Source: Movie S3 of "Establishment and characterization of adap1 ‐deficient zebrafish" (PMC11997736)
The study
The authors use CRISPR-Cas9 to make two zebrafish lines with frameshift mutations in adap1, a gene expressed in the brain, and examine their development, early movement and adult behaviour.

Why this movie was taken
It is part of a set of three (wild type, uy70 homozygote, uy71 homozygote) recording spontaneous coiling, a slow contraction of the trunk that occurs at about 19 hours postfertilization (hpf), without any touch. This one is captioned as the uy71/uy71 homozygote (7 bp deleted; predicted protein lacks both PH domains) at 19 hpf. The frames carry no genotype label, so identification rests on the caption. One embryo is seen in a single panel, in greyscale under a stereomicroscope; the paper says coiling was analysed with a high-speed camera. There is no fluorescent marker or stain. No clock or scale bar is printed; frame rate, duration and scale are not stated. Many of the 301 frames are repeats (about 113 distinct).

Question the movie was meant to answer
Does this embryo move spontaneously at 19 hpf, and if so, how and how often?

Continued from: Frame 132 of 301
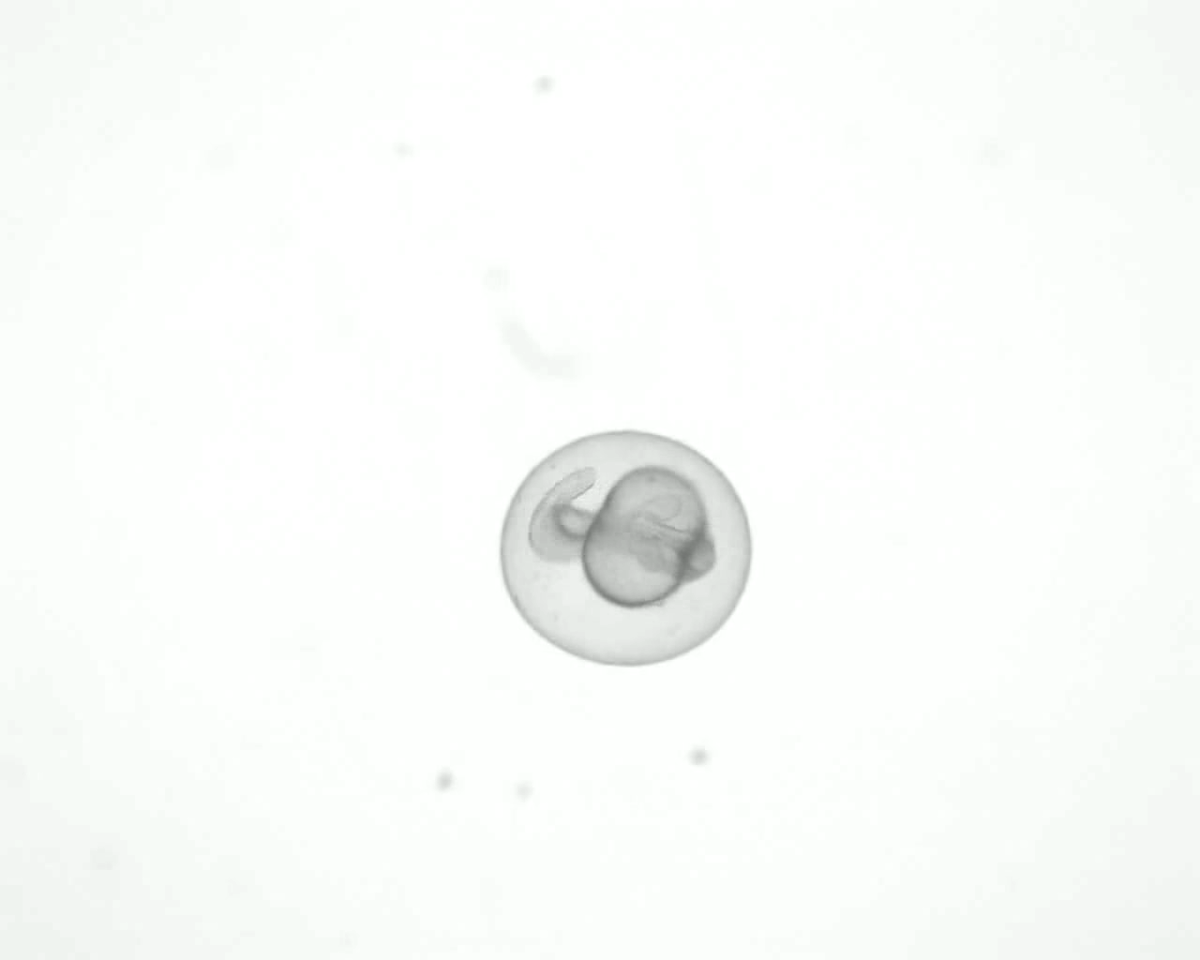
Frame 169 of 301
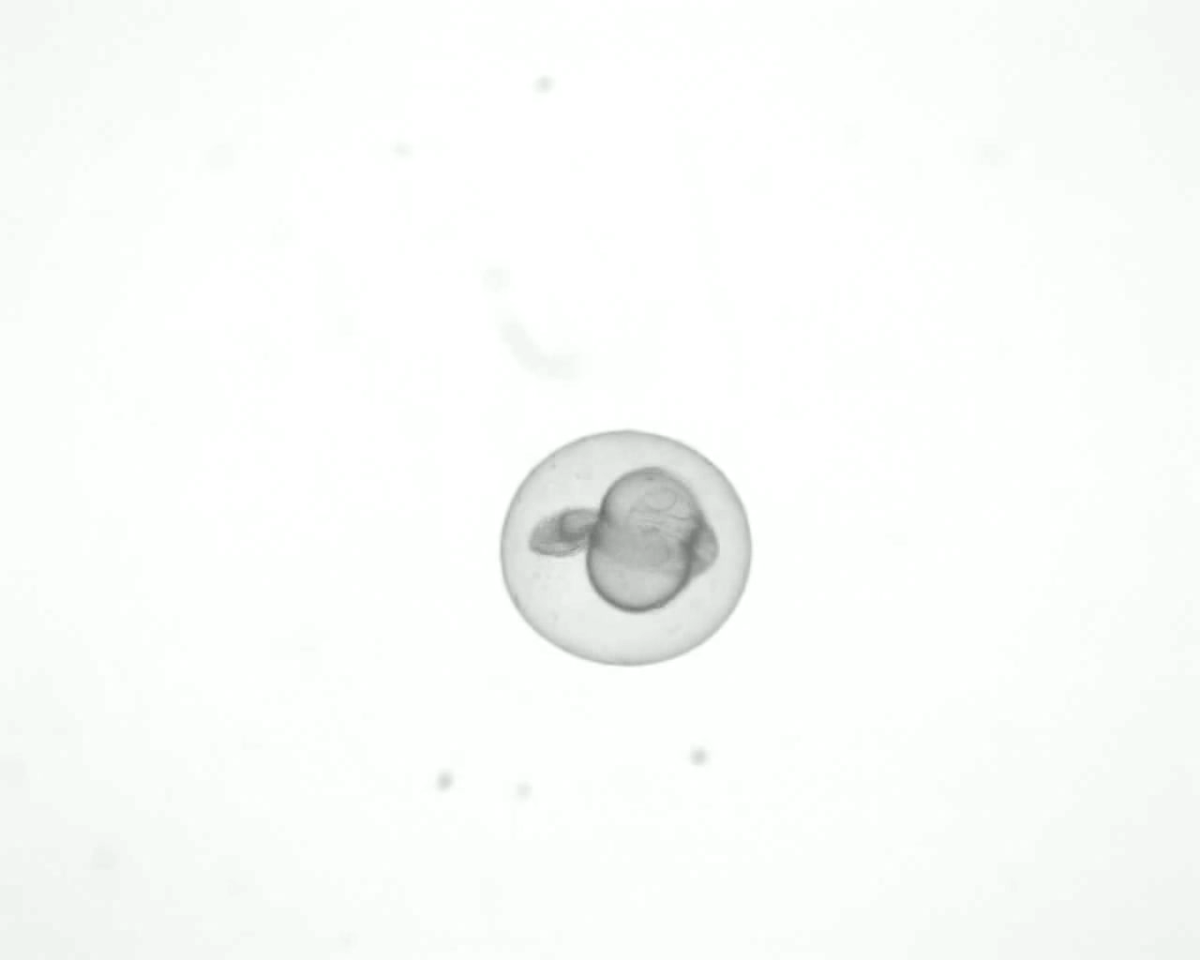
The embryo repeats its movement cycle, which fits rhythmic drive from spinal pacemaker neurons better than isolated twitches. The tail hook first folds in quickly. Its pale free tip then shortens slowly behind or over the trunk while head and yolk barely move, leaving a dense, angled spindle. From about frame 164 the tail swings outward toward the body line as head and yolk turn about 12° the opposite way, showing a real change of bend within the trunk. At frame 169 the tail is still short of being in line.

This order, from hook to slow folding to outward swing, matches frames 14-40 and 69-107. The outward swings begin near frames 36, 100 and 164, about 64 frames apart, though frames cannot be converted to seconds. The angled spindle is therefore a regular stage of the cycle.

The late swing could be final relaxation of the contracted side or a burst from the opposite side's motoneurons. Its abruptness after slow change slightly favours a new burst, but stored elastic bend being released would look similar.

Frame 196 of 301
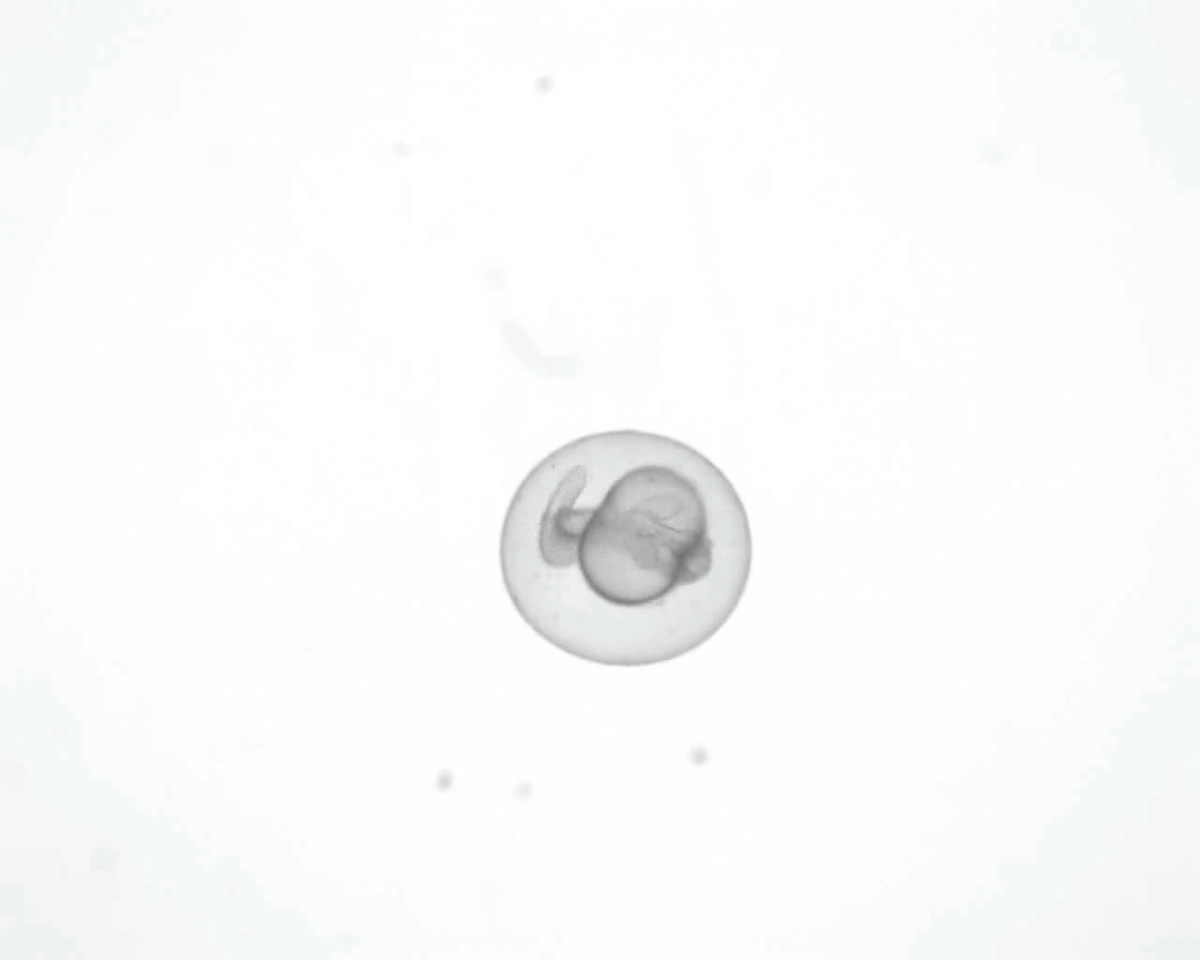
The embryo completes its outward swing, drifts back, and then fires off another coil, most likely from a fresh burst in the spinal motoneurons of one side. The tail narrows and comes nearly into line with the body by about frame 176, but does not clearly pass it, so this swing is weaker than those near frames 48 and 112. Tail, head and yolk then drift slowly back by about 6-9°, probably as the muscle relaxes. From about frame 190 the pale tip emerges beside the yolk and the tail opens abruptly into a hook with a free tip. Head and midline tilt about 17° with it, as expected when a bending tail turns a floating body.

The hooks that begin near frames 61, 127 and 190 are 63-66 frames apart. Such regularity strengthens the case for pacemaker drive and weakens chance recoil, though no rate in seconds follows. Each cycle has two fast phases that turn the head in opposite directions, and each is followed by a slow partial return, so one cycle most simply contains two coils on alternating sides. This is an inference, since the body's rolling hides which muscle shortens.

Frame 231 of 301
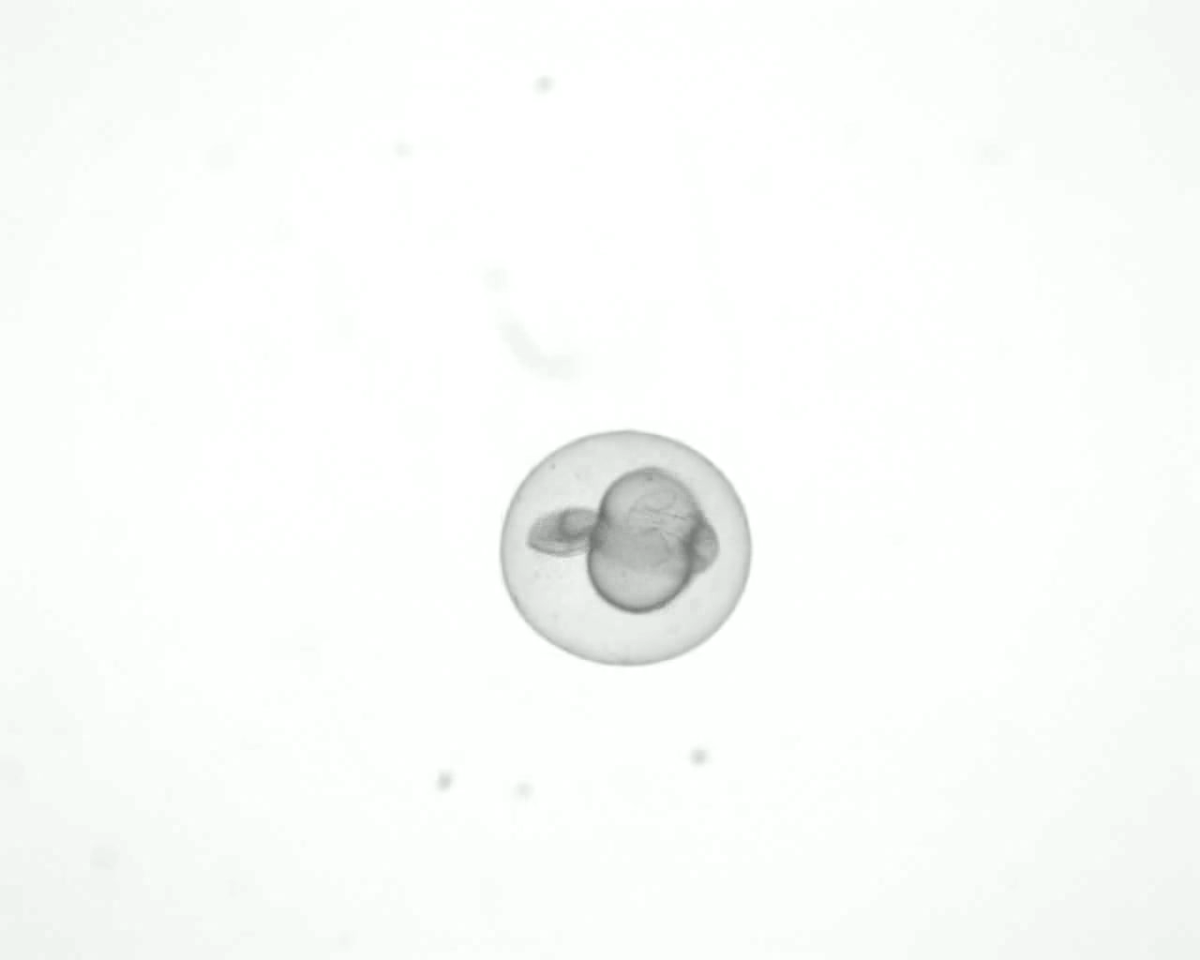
The embryo completes the same cycle again: a probable coil relaxes, then a second fast movement follows. The tail hook folds in quickly, and its pale tip then shortens slowly beside the yolk while head and yolk barely move, as expected if motoneuron firing has stopped and axial muscle is relaxing against a viscous fluid. From about frame 227 the tail swings abruptly outward toward the body line, while head and yolk turn about 13° the opposite way.

Elastic recoil in fluid should slow as it nears rest, so this late acceleration favours a fresh burst, perhaps from the opposite side's motoneurons. A folded tail slipping free of the yolk or trunk could also look sudden. At frame 231 the tail has not yet reached the body line, so this frame alone cannot separate a swing that stops at straight from one that goes past it.

The outward swings that begin near frames 36, 100, 164 and 227 come 63-64 frames apart, matching the hooks and supporting one sustained rhythm in this captioned mutant.

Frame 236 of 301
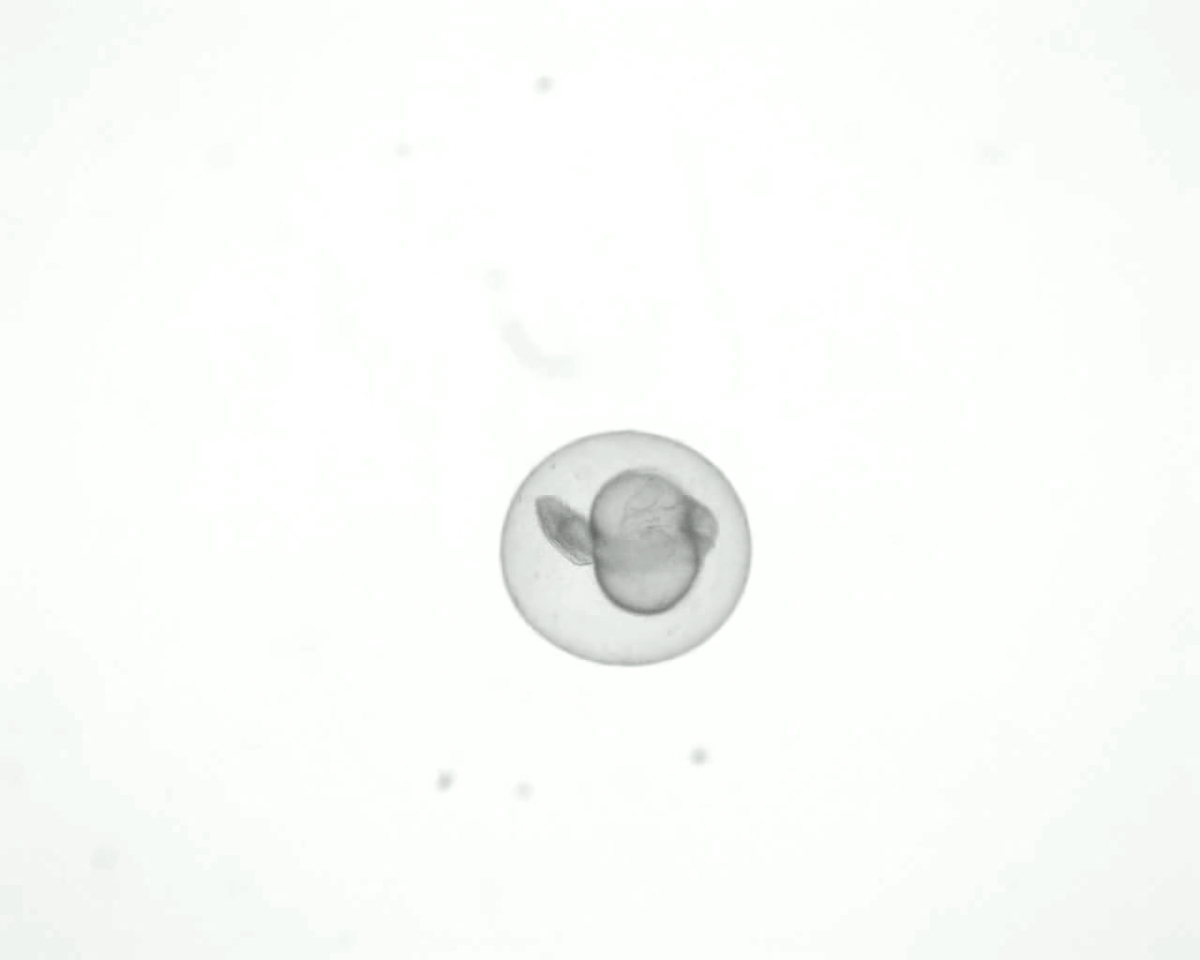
The embryo bends through straight and over to the other side, which favours active contraction of the opposite axial muscle over relaxation of the last coil. The tail moves from short of the body line to about 60° beyond it, while head and yolk turn about 20° the opposite way, so both ends now tip toward the same flank in a C.

The swing does not slow as the tail crosses the body line. Passive recoil in viscous fluid should slow and stop near the resting shape, so a fresh motoneuron burst on the new concave side is more likely. The tail also becomes denser and narrower, so it is probably rolling or tilting as it bends.

This swing passes further beyond straight than those near frames 48 and 112, and the one near frame 176 hardly passed it, so the strength of this movement varies from cycle to cycle even though its timing is regular. It also supports two coils per cycle on alternating sides, although the true resting shape may itself be curved and rolling could exaggerate the bend.

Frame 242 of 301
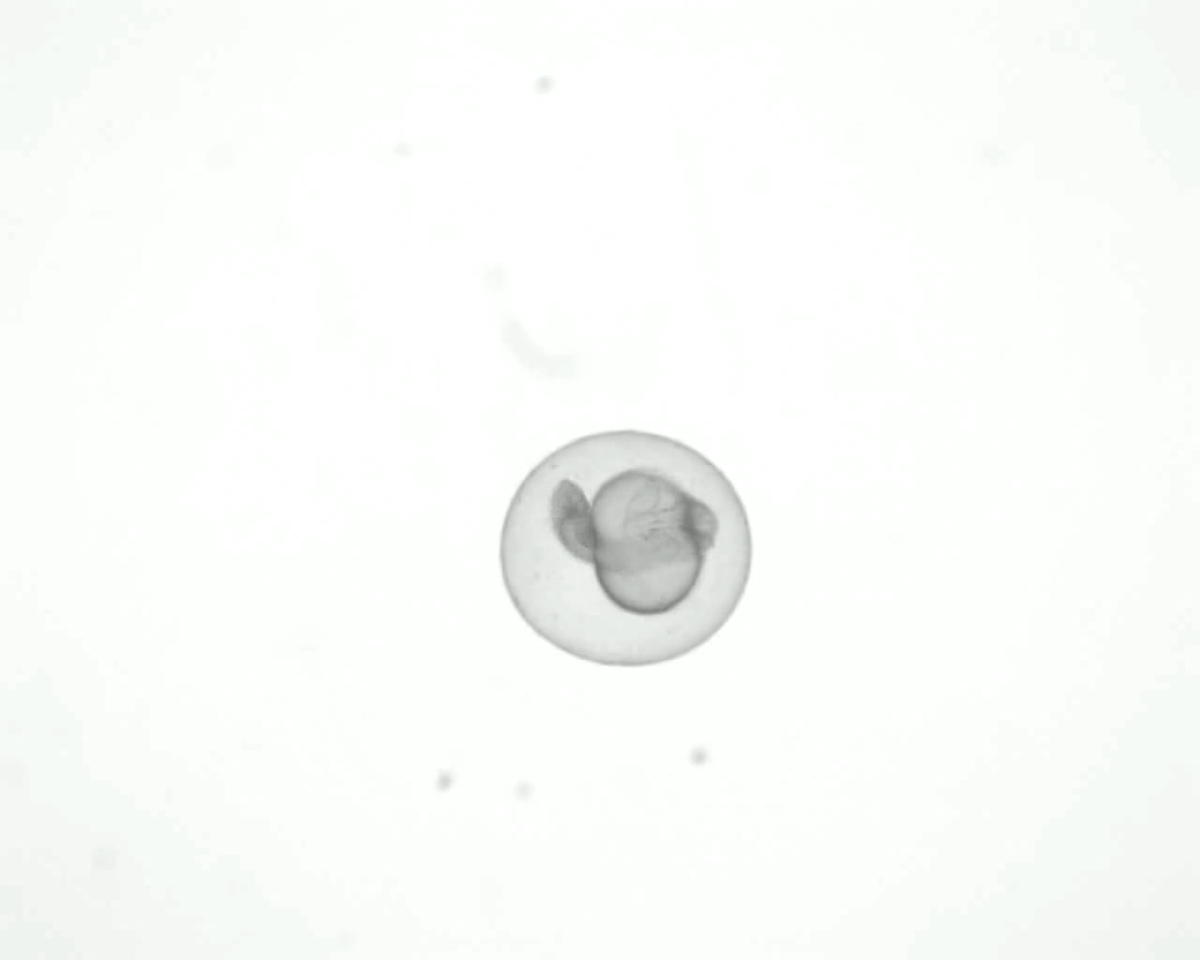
The embryo takes the bend it began at frame 236 to its peak, most simply because the motoneurons on the new concave side are ending their burst and the axial muscle there is finishing its shortening. The tail keeps turning the same way, closing toward the yolk flank until it stands almost upright beside it. Head and yolk turn only about another 3-5°, reach their furthest tilt at about frame 240, and have just begun to turn back by frame 242. The late bending is therefore mostly at the junction of tail and trunk rather than a roll of the whole animal.

The movement slows steadily through this interval, as expected when a burst of muscle force fades against fluid. Having gone this far past straight further weakens passive recoil, unless the resting tail is itself strongly curved. The tail also shortens in view and its base broadens with an inner outline, so it is probably tilting or starting to fold out of the viewing plane, which limits how much bend can be judged.

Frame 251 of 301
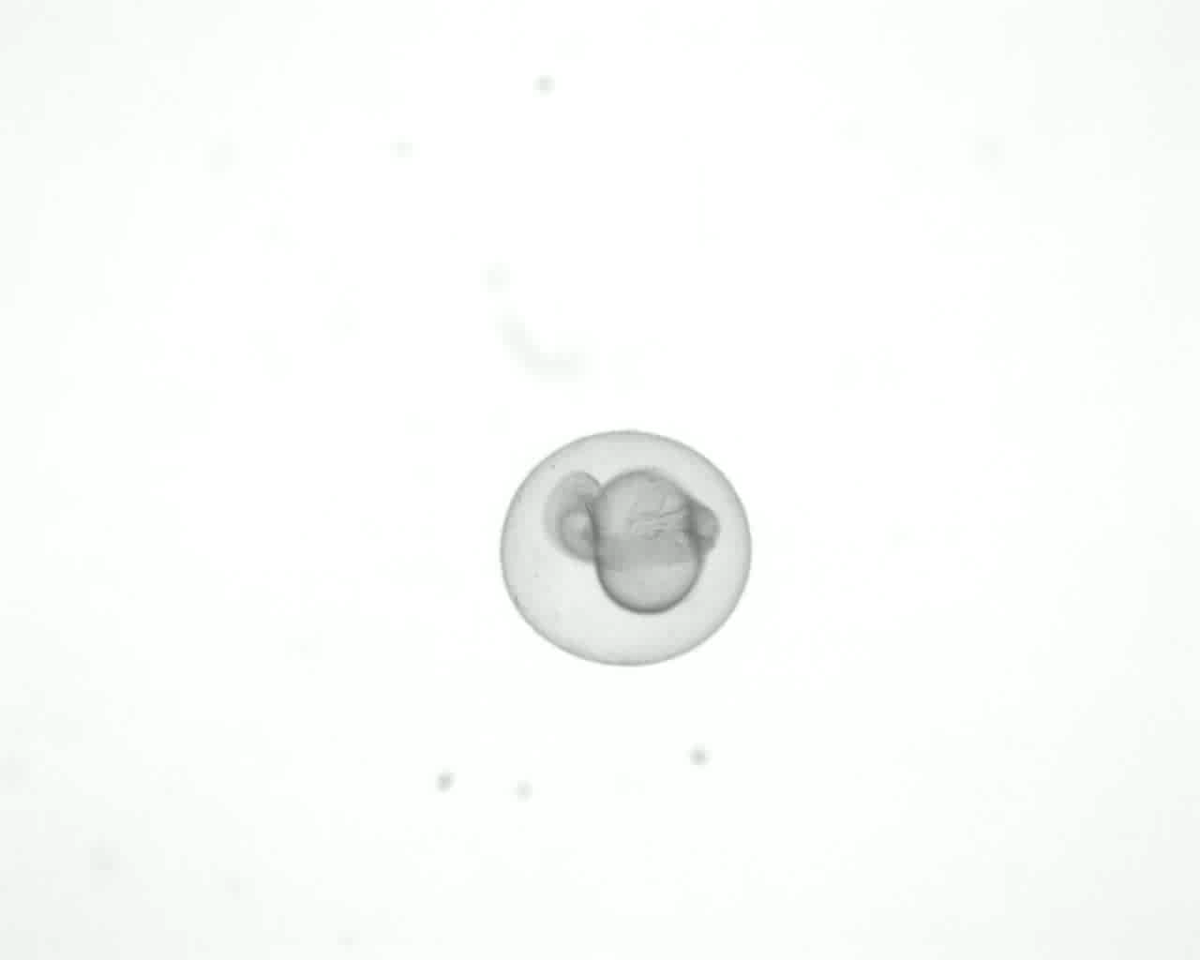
The embryo eases back from its strongest bend, probably because motoneuron firing on the concave side has stopped and the axial muscle there is relaxing. Head and yolk turn slowly back by about 5-8°, and the motion dies away until the body is nearly still by frame 250. Meanwhile the dense upright spindle broadens step by step into a pale curl around a lighter centre, with its tip arching toward the yolk. The paling suggests that the tail is rotating to lie flatter in the viewing plane, so the apparent curling need not be new bend.

The posture now resembles the closed curl of frame 1, about four 62-63-frame cycles earlier, so that first frame probably caught the quiet end of a similar strong coil. After the swings near frames 48, 112 and 176 the tail eased back only as a spindle; this flatter curl may follow only when the bend has gone well past straight. A contraction that still curls the tail remains possible, because the view cannot separate twist from bend.

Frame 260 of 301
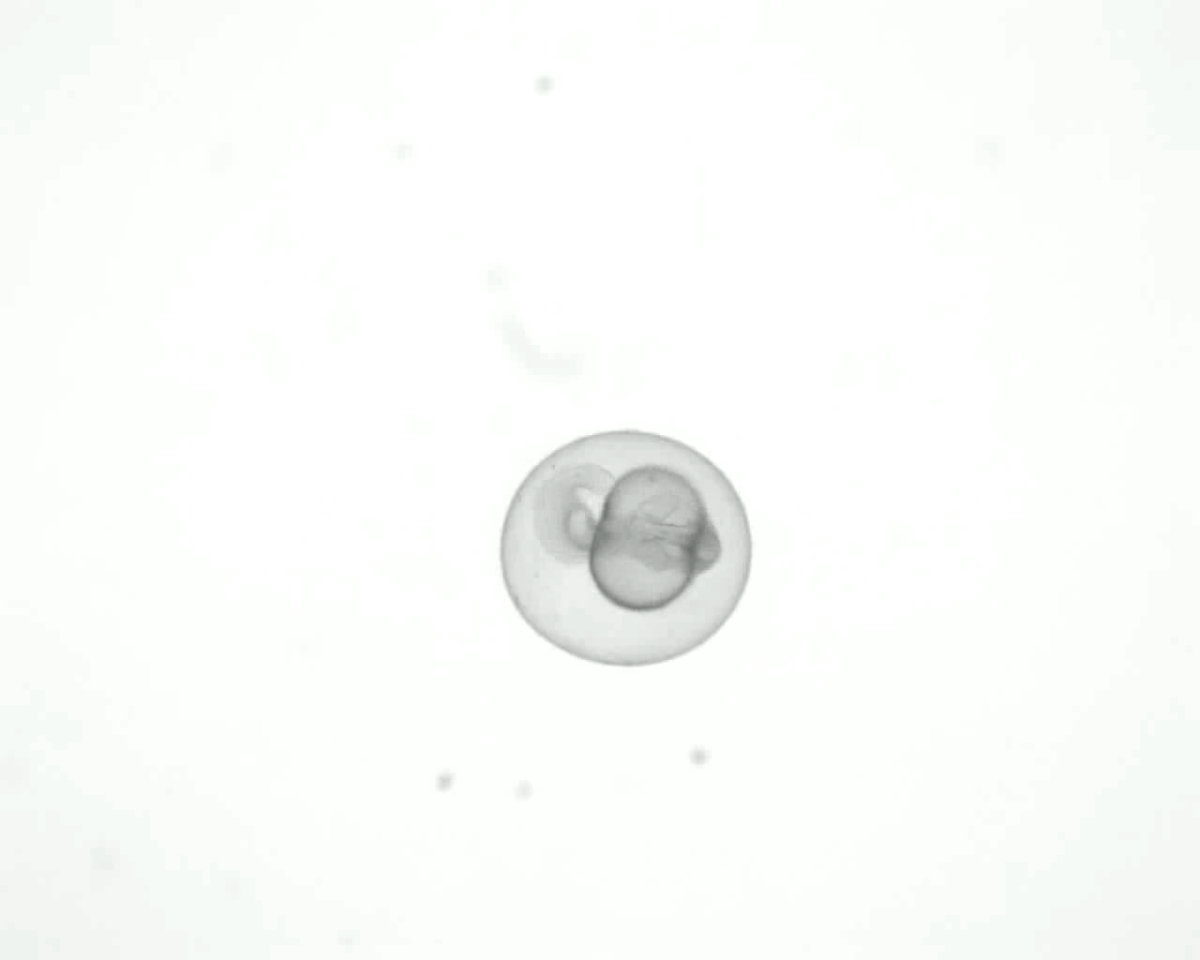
The embryo begins the next fast phase of its rhythm, probably as a new burst of spinal motoneuron firing contracts axial muscle and rolls the body. The curled tail barely changes at first. From about frame 256 it spreads away from the yolk, opening a clear gap beside its pale inner centre, while the midline and head wedge tilt about 20° the opposite way. The tail also pales and broadens, so it is probably turning flatter to the viewing plane as well as changing its bend.

This repeats the opening at frames 1-9 about four cycles later, and comes about 66 frames after the last hook began, which supports sustained pacemaker drive in this captioned mutant. The acceleration after a near pause favours renewed muscle force over simple relaxation. The head turns the opposite way from the swing at frames 231-236, so swing and opening are most simply two coils on opposite sides. Release of bend stored from that strong coil, or a tail slipping free of the yolk, could add to the movement. The free tip of a full hook is not yet clear.

